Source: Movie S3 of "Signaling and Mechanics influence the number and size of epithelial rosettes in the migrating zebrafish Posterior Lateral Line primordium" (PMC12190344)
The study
The authors film the primordium, a group of about 140 cells that migrates caudally under the skin and forms epithelial rosettes, while changing chemokine (cxcl12a/sdf1a) signalling or Src kinase activity, and build computer models of cell clustering.

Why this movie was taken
It is the wildtype control for embryos with heat-shock-induced cxcl12a. Spinning disk confocal, 40x water objective, live embryo. Top: cell membranes (cldnb:lyn-egfp), coloured by signal intensity, warm or bright = high; this display is meant to make apical constrictions visible. Bottom: nuclei (cxcr4b:h2a-mcherry) coloured by particle image velocimetry, warm = higher horizontal velocity (µm/min), cool = lower; no colour bar in the frames. One image every 5 min; printed clock 00:00 to 03:20, read as h:min. The stage was shifted by hand during filming and images were stitched, which probably explains the black areas. Scale bar drawn, length not stated. Unsure: exact age at the start (heat shocks were at 27–28 hpf) and whether this control was itself heat-shocked.

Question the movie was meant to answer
In an unperturbed primordium, how is cell speed distributed along its length over time, and what do the apical constrictions do?

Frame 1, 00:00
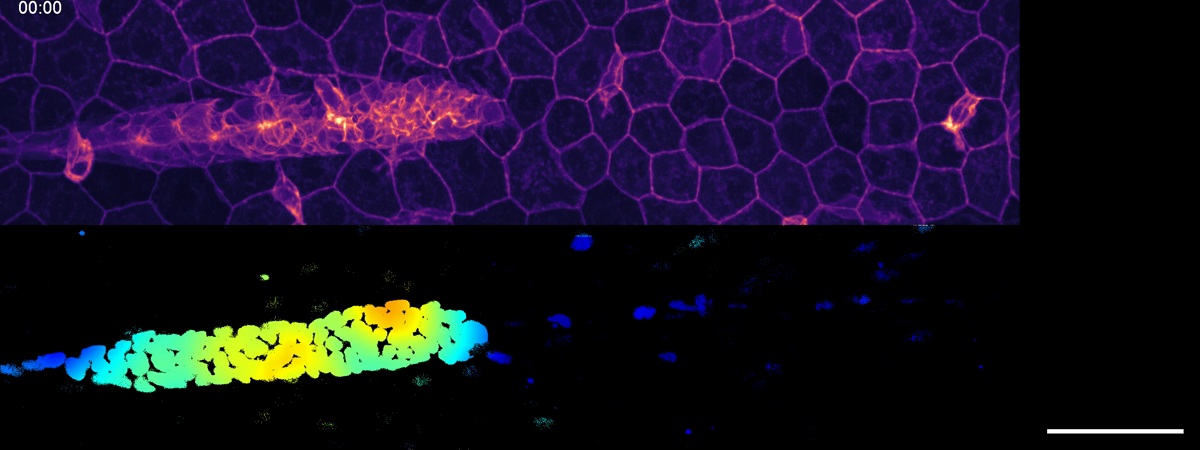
The posterior lateral line primordium is migrating caudally as one cohesive group beneath the skin, whose large polygonal cells also carry the cldnb membrane reporter. From other work, Cxcl12a lies along its path; leading cells sense it through Cxcr4b, while trailing cells express Ackr3b (Cxcr7b), which removes the ligand, so the group makes its own gradient. Wnt activity dominates at the front, and Fgf signalling behind it drives cells to constrict apically into rosettes, which are later deposited as neuromasts linked by interneuromast cells. This control asks how speed is shared along that column when chemokine supply is undisturbed.

At the start the primordium is intact and already moving. Its trailing two-thirds holds several separate membrane foci with cell borders converging on them, consistent with apical constrictions of rosettes at different stages, whereas the front is a dense mesh of small cells without such clear centres. The brightest focus touches an elongated cell resembling the scattered bright cells in the skin, perhaps ionocytes, so part of that signal may not be a constriction. Nuclei move fastest in mid-column and in a patch behind the front, and slower at the tip and rear. The slowest form a thin trailing chain, probably future interneuromast cells being left behind.

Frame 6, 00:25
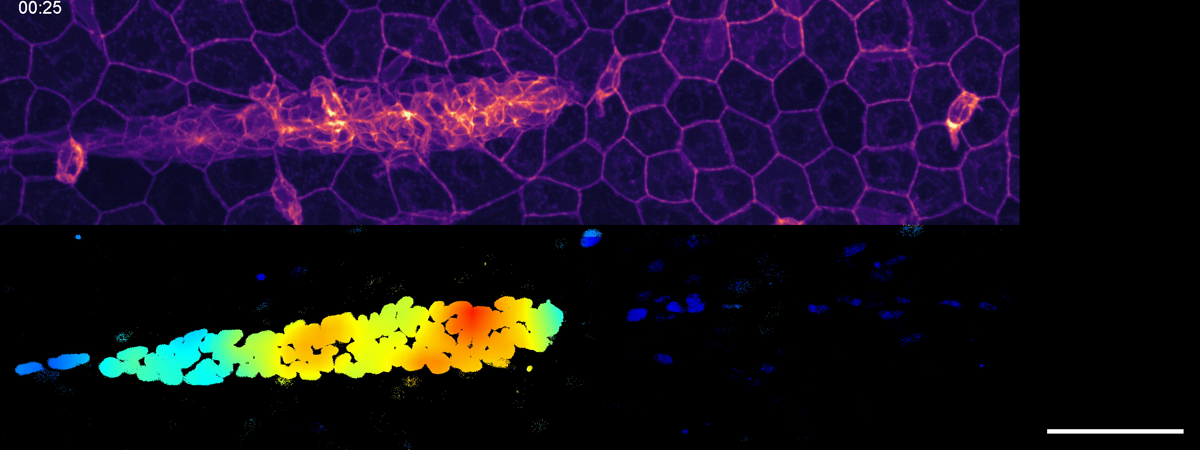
The primordium keeps migrating caudally as one group, but it stretches: the front advances about twice as far as the rear of the main cluster, and the trailing chain creeps still more slowly. Each rosette focus travels with the cells, the two anterior-most in step and the rear one lagging slightly, so these constrictions persist as lasting multicellular structures. The focus beside the elongated cell has moved ahead of it while that cell stayed put, so my earlier doubt can be dropped: it is a primordium constriction.

Speed is pulsed. Fast cells first occupy mid-column, the fast region spreads and then lies further back as the front slows, most of the group is slower by 00:20, and at 00:25 the front surges again. Surrounding nuclei stay slow, which argues against stage drift. Cells probably pull intermittently, with adhesion transmitting force along the column, although one cycle cannot establish a travelling wave. Tip slowness may partly reflect velocity averaging at the edge.

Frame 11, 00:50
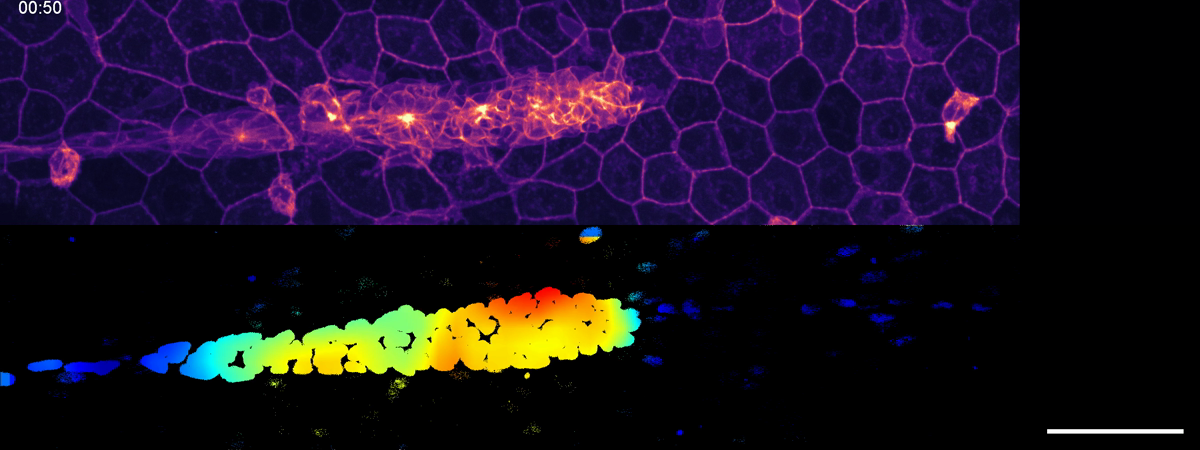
The primordium is now lengthening mainly at its rear. The two clear anterior constrictions and the leading tip advance by nearly the same distance, while the trailing rosette covers only a little over half as much, widening the gap between them. The last nuclei of the cluster elongate and space out into the slow chain, so rear cells are probably being drawn into a thin strand by adhesion to faster cells ahead. This could precede deposition, but no rosette has been left behind.

The fast zone peaks behind the tip at 00:30, weakens, and recovers in the front half by 00:45. Yet the constrictions move in nearly equal five-minute steps, weakening my idea of strong pulses. The tip also keeps pace, so its slow values probably come from averaging with stationary nuclei just ahead. The upper-edge hotspot is doubtful too, since a stationary nucleus nearby also reads partly fast.

The bright spot that stayed in place belongs to the elongated skin cell; the neighbouring rosette has moved on.

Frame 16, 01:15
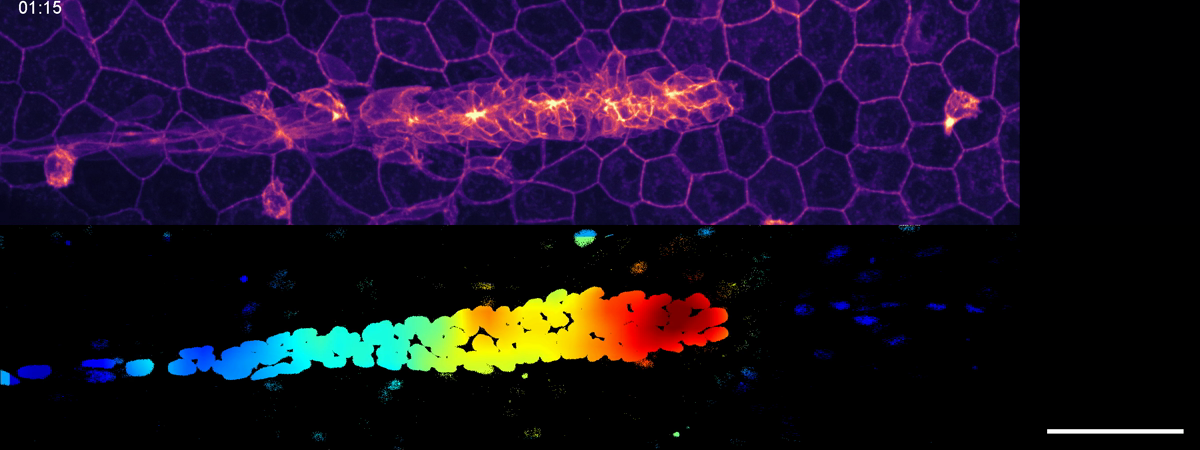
The primordium is now stretching at both ends around a steadily moving middle. Three rosette constrictions, including one emerging beside the stationary skin cell, move in step and keep their spacing, so this middle section behaves as one mechanically coupled unit. The leading tip advances roughly a quarter farther, while the rearmost rosette covers only about half their distance and its neighbouring nuclei thin into the chain. Those rear cells probably pull less or grip more strongly as they approach deposition, but the rosette still moves, so it has not been deposited.

The velocity map now shows a front-to-rear decline, and displacement supports that ordering. Its extremes differ in reliability: the nearly stationary frontal patch at 01:10 cannot be right, because the front and tip keep advancing then, whereas the fast front at 01:15 is at least partly real, since nuclei there step clearly farther than those in mid-column. Leading cells are probably pulling ahead of the epithelial rosettes behind them.

Membrane signal at the front gathers into brighter convergence points, perhaps new constrictions forming, but these fluctuate and need to persist before I call them rosettes.

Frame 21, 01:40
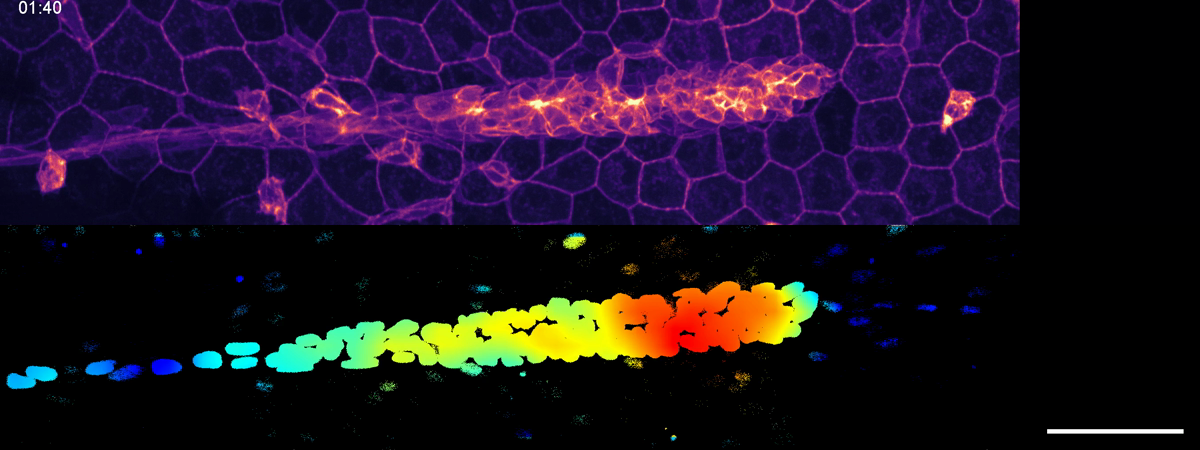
The primordium keeps migrating caudally, and the stretch now lies toward its front instead of its rear. The rearmost rosette, faint as it passes the stationary skin cell, has sped up and covers as much ground as the next two, so these three hold their spacing. The fourth rosette covers roughly a quarter more and the tip about two-fifths more, so the gap ahead of the third rosette widens. Rear lagging is therefore not a one-way slide into deposition: cells there can be drawn along again, probably by adhesion to faster neighbours or by renewed pulling of their own.

At the back, the compact cluster still sheds cells into the chain: nuclei that were packed at its rear are now strung out singly or in pairs. This is probably interneuromast thinning; no rosette has been left behind.

Since 01:15 the fastest nuclei have stayed at nearly the same place along the flank while the column moves through it. A local difference in ligand or substrate could do this, though uneven imaging there remains possible. The tip's slow readings again conflict with its even advance, and it now almost touches slow nuclei ahead, which supports averaging. Frontal membrane convergences travel with their cells but keep rearranging, so a new rosette there remains only likely.

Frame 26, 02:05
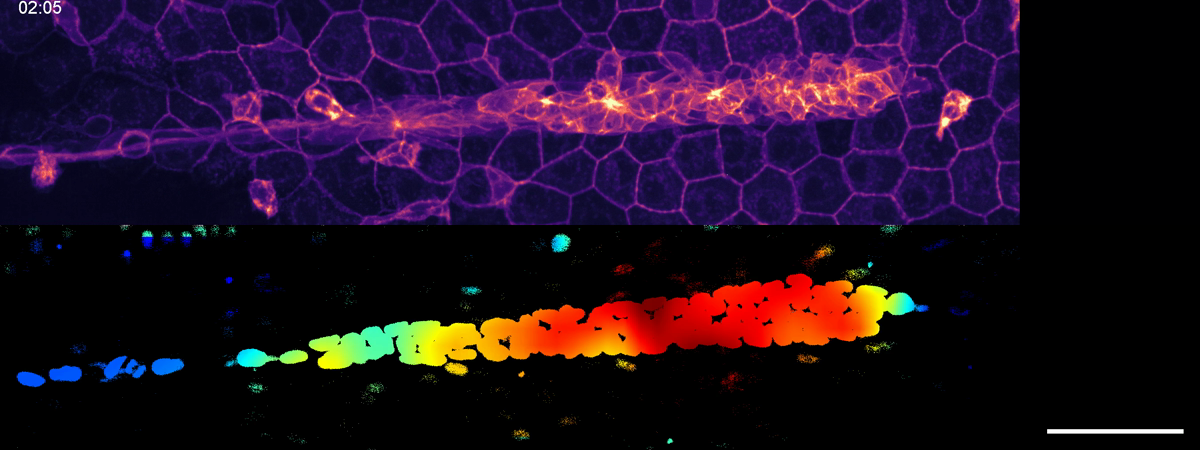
The primordium is separating from its trail while the main group keeps migrating. The hindmost chain nuclei have practically stopped, whereas those just behind the cluster still follow, opening a gap that thin membrane strands bridge; the stationary cells are probably becoming interneuromast cells. One cell in this chain divides: it rounds up as its chromatin gathers into a plate by 01:55 to 02:00, and at 02:05 two parallel chromatin sets have separated, so it is in anaphase, with cytokinesis still to come. Its nucleus is dimmer than its neighbours', so its chain identity is likely rather than certain.

The faint rearmost rosette, now clear of the stationary skin cell, lags again: it covers only about three-quarters of the distance of the two rosettes ahead, which still move in step. It is not deposited. The fourth rosette and the tip advance farther still, so the column keeps stretching along most of its length.

Fast motion seems to spread rearward at 02:05, but nearby skin nuclei also read fast, making this peak suspect. Frontal membrane convergences have dispersed again, weakening the case for a new rosette.

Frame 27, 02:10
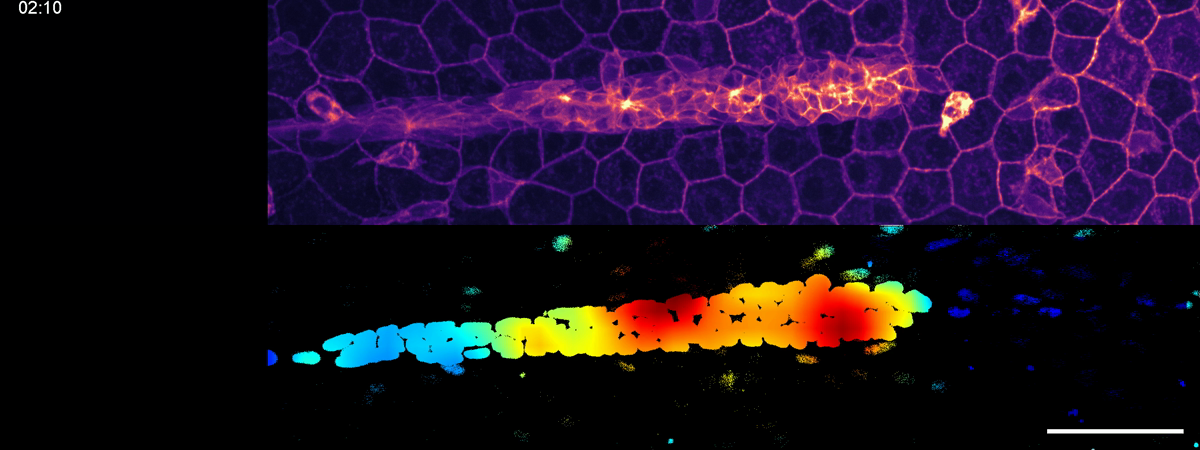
The primordium keeps migrating caudally, and its rear is again lagging. The faint rearmost constriction advances only about two-thirds as far as the three rosettes ahead, which take nearly equal steps, as does the tip. The column therefore still stretches at its hind end, probably because those cells pull less or hold more strongly to their surroundings, but the rear rosette is still moving and is not deposited.

The velocity map now reads much slower over the rear cluster. The direction of that change fits the lag, but its sharpness over one interval is less secure, and the two fast patches have no matching difference between rosettes. Skin nuclei beside the column still read partly fast although their neighbours stay put.

The shifted view reveals uninterrupted skin ahead, with scattered slow nuclei along the path; the tip has just reached the nearest one. It also removes the stalled chain, so the daughters of the cell dividing there can't be followed.

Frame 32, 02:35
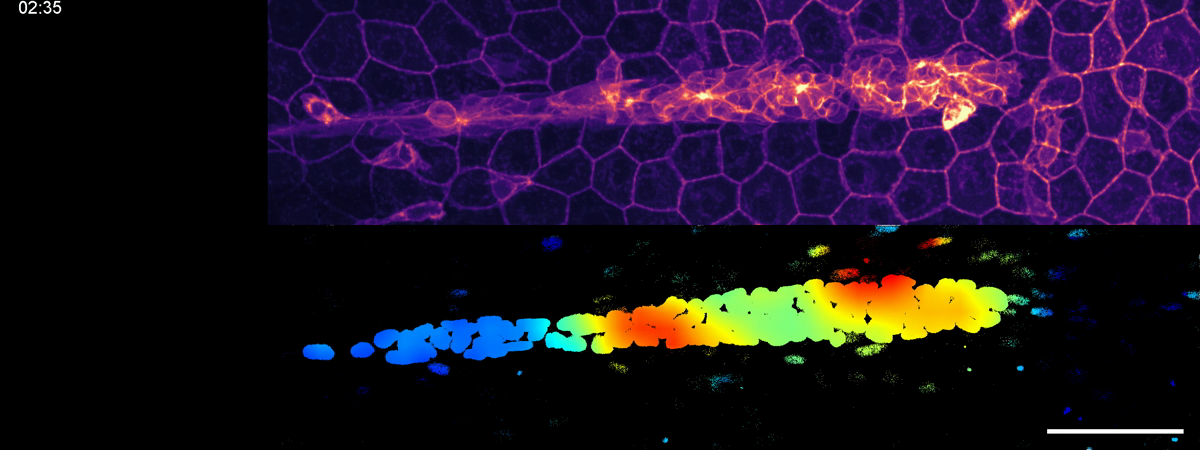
The primordium keeps advancing, with the strongest lag confined to its hind end. The faint rear rosette and the last trailing nuclei cover only about two-thirds as much ground as the third rosette. The second rosette, which passes another stationary skin cell, covers about four-fifths, so it trails only mildly and the widest new gap lies between it and the rear rosette or just ahead of it. The hind cells probably pull less or grip more as they near deposition, but nothing has been left behind. The third rosette moves slightly farther than the fourth, matching the faster zone around it in the velocity map.

Cells divide while the group migrates. Below the fourth rosette, at the edge of the column, a cell rounds up and by 02:35 contains two separated chromatin sets. Beside the faint rear rosette another has rounded up with condensed chromatin, so it is entering mitosis, although it has not yet divided.

The front slides past the bright skin cell, which stays in place. The tip keeps a fairly even advance, and its slow reading fades once it has passed the slow nuclei, further supporting averaging. The fast upper-edge patch is doubtful because adjacent stationary skin nuclei switch from slow to fast with it.

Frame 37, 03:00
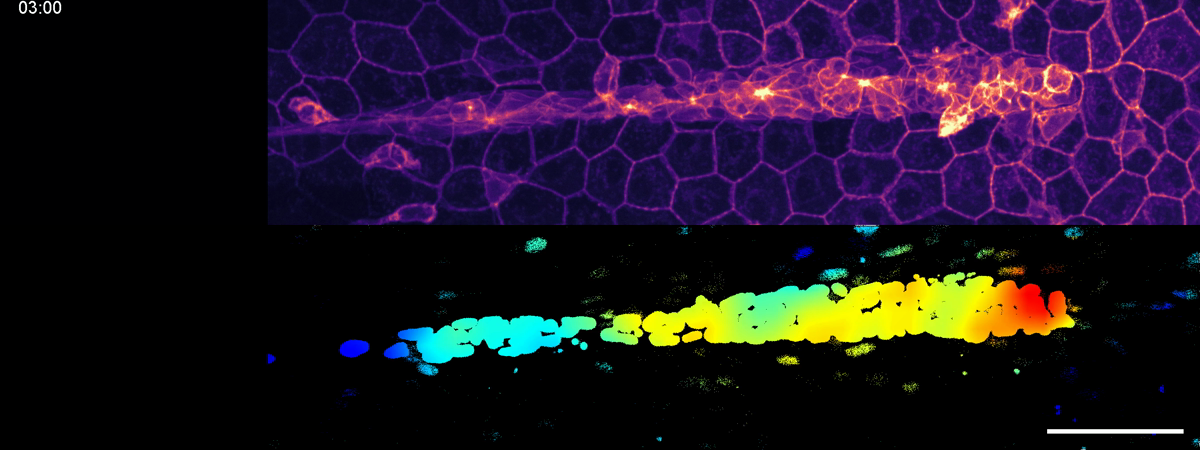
The primordium now migrates as two mechanically distinct parts: a front that advances almost as a unit and a hind group that trails. The second, third and fourth constrictions and the tip cover nearly equal ground, while the faint rear rosette and its nuclei manage only about half that distance. A thin neck with few nuclei has formed between the first and second rosettes, probably an early step toward deposition, though the hind group still moves.

Cell loss accompanies this thinning. In the forming neck a nucleus breaks into small, bright, round fragments by 02:45, most likely apoptosis; whether it helps to form the neck or follows from the strain there is unknown. Similar fragments line the upper edge of the front by 03:00.

The rounded cell in the hind cluster divides, leaving two daughters pressed together at 02:45, so hind cells still proliferate as they slow. Another cell has rounded up at the tip with its chromatin condensed into a plate. A convergence ahead of the fourth rosette has sharpened and travelled with its cells, making a new rosette there more convincing.

The tip's edge advances evenly, so its switch from very slow to very fast at 03:00 is not a surge of the whole front; nearby skin nuclei read fast too.

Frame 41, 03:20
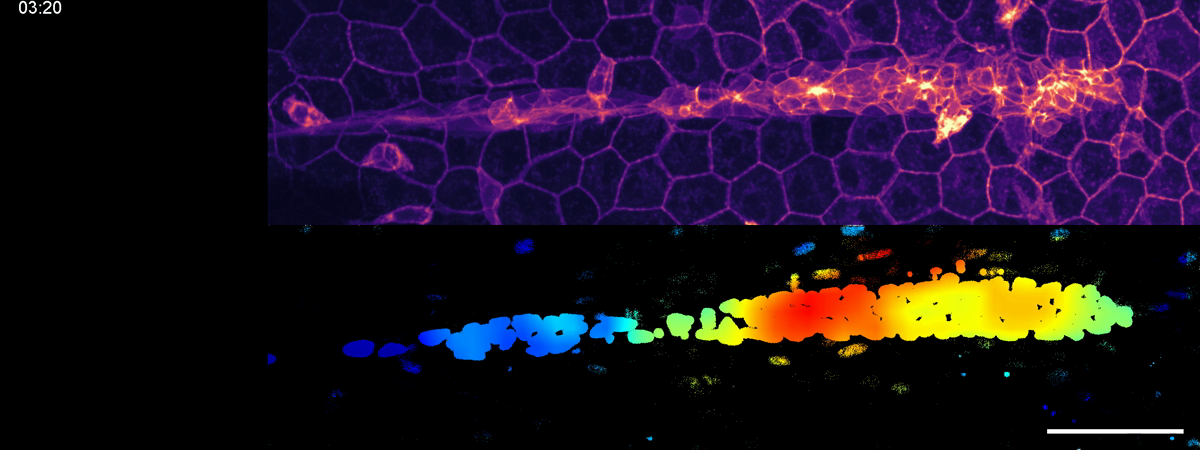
The primordium continues to divide its work between a front that migrates as a unit and a hind cluster that keeps falling behind. The third and fourth constrictions and the convergence ahead of them advance nearly as far as the tip, whereas the hind cluster covers only about half that distance and its last nuclei barely move. The neck lengthens into a strand with sparse nuclei, and the velocity map drops across it in several successive intervals, agreeing with displacement. Hind cells are probably gripping more or pulling less while adhesion still tows them, so deposition is approaching but not complete.

The second constriction lies at the front margin of this neck and covers about three-quarters of the front's distance. It remains a clear focus, so its apical organisation withstands the stretching. Behind it, bright nuclear fragments and small bright membrane rings persist in the strand, consistent with remains of dying cells; other fragments lie just outside the upper edge of the front.

The convergence ahead of the fourth rosette stays sharp, strengthening the case for a new rosette. The rounded tip cell divides: its chromatin separates into two sets at 03:05, so leading cells proliferate while they migrate. The late fast zone around the third rosette is suspect because nearby skin nuclei read fast too.

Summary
The primordium migrates caudally as an adhesive column whose rosettes travel with their cells. From other work, Cxcl12a guides it through Cxcr4b, trailing Ackr3b removes ligand, and Fgf drives rosette formation. From 00:00 to 03:20 its tip advances throughout, quickest around 01:40 to 02:10 and about a quarter slower from 02:35. The rear advances less, so the main column lengthens roughly 1.6-fold. By 00:50 rear nuclei are thinning into a slow chain. By 02:05 the hindmost chain cells have practically stopped, probably as future interneuromast cells, and a gap in nuclei separates them from the cluster, bridged by membrane strands.

The rear rosette lags to 01:15, keeps pace with the next two until 01:40, then lags increasingly. After 02:35 the hind cluster covers only about half the distance of the front, and a sparsely nucleated neck forms between them, where a nucleus breaks into fragments by 02:45. Cells divide in the chain, the hind cluster and the tip. Hind cells probably pull less or grip more while adhesion tows them. Deposition is approaching but not completed. Toward the front, a convergence ahead of the existing rosettes sharpens, probably becoming a new rosette.

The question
The movie answers this partly. In the unperturbed primordium, speed generally falls from front to rear: mild at 00:00, clear by 00:50 and 02:05, and almost a two-part split from 02:35 to 03:20. Rosette and nuclear displacement support this ordering. From 01:15 to about 02:20 a fast zone stays near one place along the flank while cells pass through it; a local property of the path or uneven imaging could explain this. Other isolated peaks are insecure where stationary skin nuclei also read fast. The slow tip is probably averaging, and no travelling speed wave is established.

The four apical constrictions persist and travel with their cells, spreading apart toward the rear; at 00:50 they coincide with gaps between nuclei. One embryo without a velocity scale cannot give typical speeds.

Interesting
First, the column thins between the first two rosettes as a nucleus there fragments (02:35 to 02:45). Cell death may weaken the link between front and hind groups, result from strain, or reflect light damage, since fragments also appear at the front. The fragments are clear; their cause is a guess. Film with a caspase reporter at lower light, block caspases, and laser-cut the neck to measure recoil.

Second, membrane convergences at the front are present at 00:50, dispersed at 02:05, and one is sharp from 02:35 to 03:20. Rosette assembly may pass through reversible attempts before stabilising. I am moderately confident of the fluctuation, but less that it is the same cells throughout. Track single cells with an apical marker and an Fgf reporter, then block Fgf acutely.

Third, cells divide at very different speeds of travel: in the almost stopped chain (anaphase at 02:05), the slow hind cluster (daughters at 02:45) and the leading tip (separation at 03:05). Slowing therefore need not mean leaving the cell cycle. Divisions are clear, though the chain cell's dim nucleus leaves its identity less certain. Film longer with a cell-cycle reporter and follow the daughters.

